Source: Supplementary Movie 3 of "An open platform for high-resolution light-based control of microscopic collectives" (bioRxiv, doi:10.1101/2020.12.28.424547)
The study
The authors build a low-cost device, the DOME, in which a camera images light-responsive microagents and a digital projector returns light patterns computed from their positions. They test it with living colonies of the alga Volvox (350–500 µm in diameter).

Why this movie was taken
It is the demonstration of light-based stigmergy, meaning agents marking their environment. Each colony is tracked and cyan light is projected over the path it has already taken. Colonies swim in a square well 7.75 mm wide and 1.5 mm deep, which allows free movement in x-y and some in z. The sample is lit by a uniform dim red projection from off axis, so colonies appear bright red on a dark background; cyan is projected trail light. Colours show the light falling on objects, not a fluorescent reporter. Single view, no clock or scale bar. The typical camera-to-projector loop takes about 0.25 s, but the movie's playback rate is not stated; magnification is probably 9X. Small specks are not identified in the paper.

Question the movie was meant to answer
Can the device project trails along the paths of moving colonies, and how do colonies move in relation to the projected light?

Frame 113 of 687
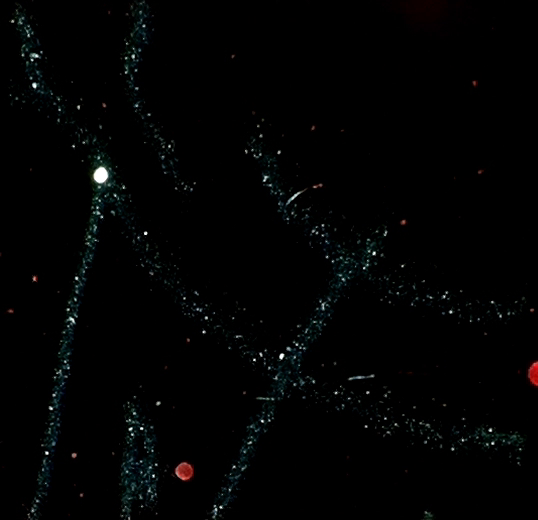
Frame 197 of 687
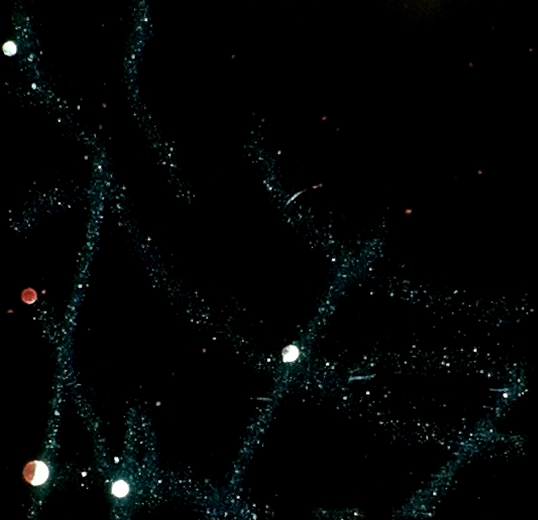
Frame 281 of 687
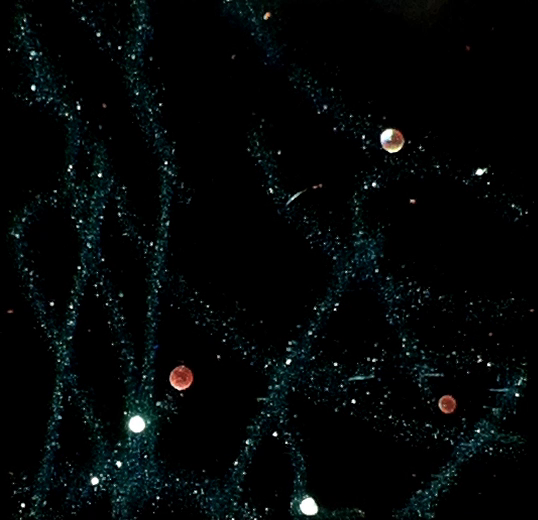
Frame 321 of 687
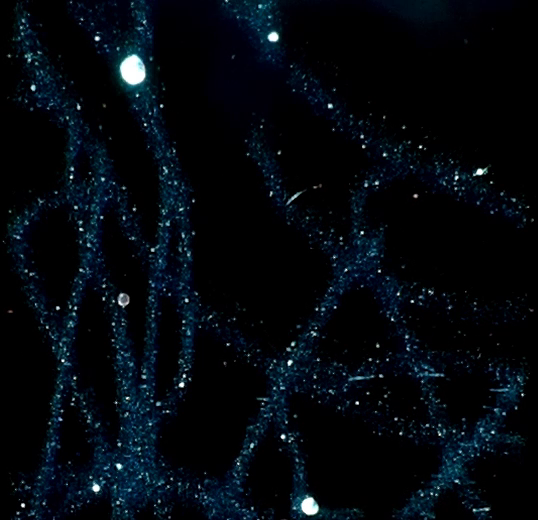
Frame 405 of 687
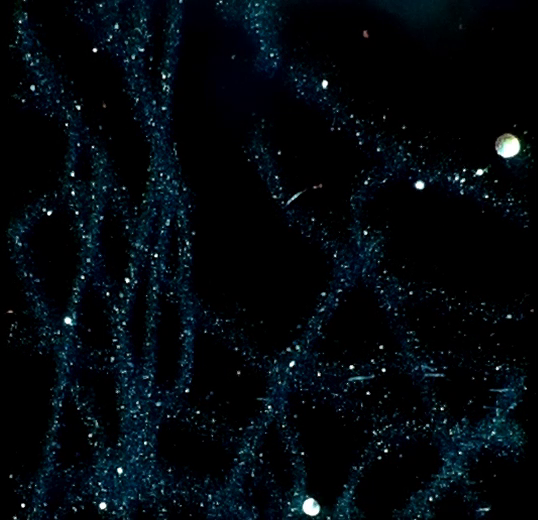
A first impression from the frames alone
Some apparent arrests may be vertical swimming along the light beam, not loss of flagellar thrust. Frames show lateral near-arrest while a colony is fully lit, then a restart, often still lit. The single view shows only x-y motion and the well is 1.5 mm deep, several colony diameters. Volvox is phototactic. Inference: a colony flooded by an axial beam could turn along it, appear to stop, reach the floor or surface, then slide off sideways. This could explain why arrests are deeper and longer than the known transient light-slowing. Saturated lit discs prevent judging depth from focus.

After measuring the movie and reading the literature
Volvox stops in light: thrust loss more likely
Volvox colonies on projected light marks stop moving sideways for a few seconds and restart; the abruptness and mostly retained headings favour a known brief loss of thrust over vertical swimming, but depth was never measured, so vertical swimming in some colonies cannot be excluded.

Depth was never recorded here, and the one test that might have stood in for it, colony spin, came out mixed. What follows about cause is therefore inference.

What is seen: colonies crossing their own or others' painted light stop moving sideways and later leave. I counted 10 such arrests in Movie 3, lasting 2.8-6.2 s, including all three sites named by the reader, although the left-bundle halt is at frames 427-441, earlier than stated. All are well lit, partly because the painted mark catches up with a colony that has stopped.

The reader suggested that some are swimming up or down the beam. Three measurements make this the less likely cause. Seven of 10 stops are complete within one sampled interval, about 0.55 s, although free swimmers rarely turn more than 36 degrees in that time. The beam is tilted, so a colony following it should creep sideways, and 9 of 10 creep less than that. In Movie 4, where the device imposes the pulses, strong stops follow in 24 of 52 targeted and 4 of 59 untargeted events, and 14 of the 19 whose heading could be scored continue within 38 degrees of the old course.

The contrary evidence is real. Three of 10 Movie 3 arrests and 5 of 19 in Movie 4 restart on a clearly different heading. One stop is gradual and drifts more than predicted. Three large halted colonies in Movie 4 show no spin in 219 comparisons, but they may be stuck to the glass, and 6 of 11 slow colonies do turn in the image plane at least once. Most of these are too small or plain for the method, which misread some injected rotations, yet one large colony passed that check and still turned. I no longer use spin as evidence against axial swimming.

The most probable explanation, at about 75%, is the photophobic response known from Volvox rousseletii: the anterior flagella reverse for 2-3 s, the colony slows within 1 s, sinks about 0.45 mm, and recovers in 3-4 s. That paper also says the sinking is invisible in a thin chamber viewed along gravity. So hidden depth change is likely, but as a consequence of lost thrust. Movie 3 stops are deeper than its mean reduction to 35-45% of prior speed; species, light dose and averaging could account for this.

The source paper reports the slowing and plots the pulsed version (Fig 2f-h), without discussing depth in what I read. Vertical swimming remains possible for a minority, at about 12%. A side view or tracer beads would decide it.

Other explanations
(a) Active swimming along the beam as the cause of at least some arrests: about 12%. For: depth unmeasured, 6 of 11 slow Movie 4 colonies show some in-plane turning, 3 of 10 Movie 3 and 5 of 19 Movie 4 restarts lose heading. Against: 7 of 10 stops in one interval, drift below prediction in 9 of 10, heading kept in 14 of 19. No arrest was shown to be axial swimming.
(b) Passive sinking while thrust is lost: likely to accompany (a guess of 60%, inferred from Ueki 2010). The only Movie 3 hint, 1 of 3 colonies with a usable unlit patch (track 22), is a shift of 0.8 px over frames 429-435 and 1.7 px by 437, equal to about 70-160 um if the tilt alone caused it; uncalibrated.
(c) Sticking to glass or slide: about 10% as a contributor to long halts (track 8 in Movie 3; colonies 3, 5 and 14 in Movie 4, of which 3 and 5 later moved). Poor for short pulse-timed stops.
(d) Tracking or splice artefact: about 2%. No repeated frames. Some post-470 jumps are likely tracking errors.
(e) Reverse causation (a slow colony collects its own light): explains the brightness of halted discs in Movie 3, not the imposed pulses of Movie 4.

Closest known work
PMC2920248 (Ueki 2010, opened in passages). Same: slowing within 1 s of light onset, recovery in 3-4 s, independent of prior heading to the light; anterior flagella reverse 2-3 s; spheroids sink about 0.45 mm in about 2 s; the authors note that the sinking is not seen in a 0.1 cm chamber viewed along gravity. Differs: V. rousseletii, dark-to-light switch, mean speed falls only to 35-45%. Left as new: nearly complete stops on light painted by the colonies themselves, which the source paper already reports as slowing or halting.
PMC7616094 (opened in passages): adaptive drop-and-recover flagellar response in Volvox; no trails or vertical halts.
PMC7616084, PMC6412834, PMC11009755: openings only, not opened.

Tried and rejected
Spin as a decisive test: my first version (0 of 60 comparisons at 12 degrees or more, 3 colonies) was too selective; widening it gave turning in 6 of 11 colonies, so it is withdrawn as proof. Disc diameter as depth gauge: dominated by saturation and spill. Texture in Movie 3: the dark patches are unlit projector area. First patch centroid biased by background, replaced. Heading over all events (median 13 degrees targeted, 19 untargeted) mixed weak and strong stops; replaced by the strong-stop count in a check. No sharpness-based depth estimate made.

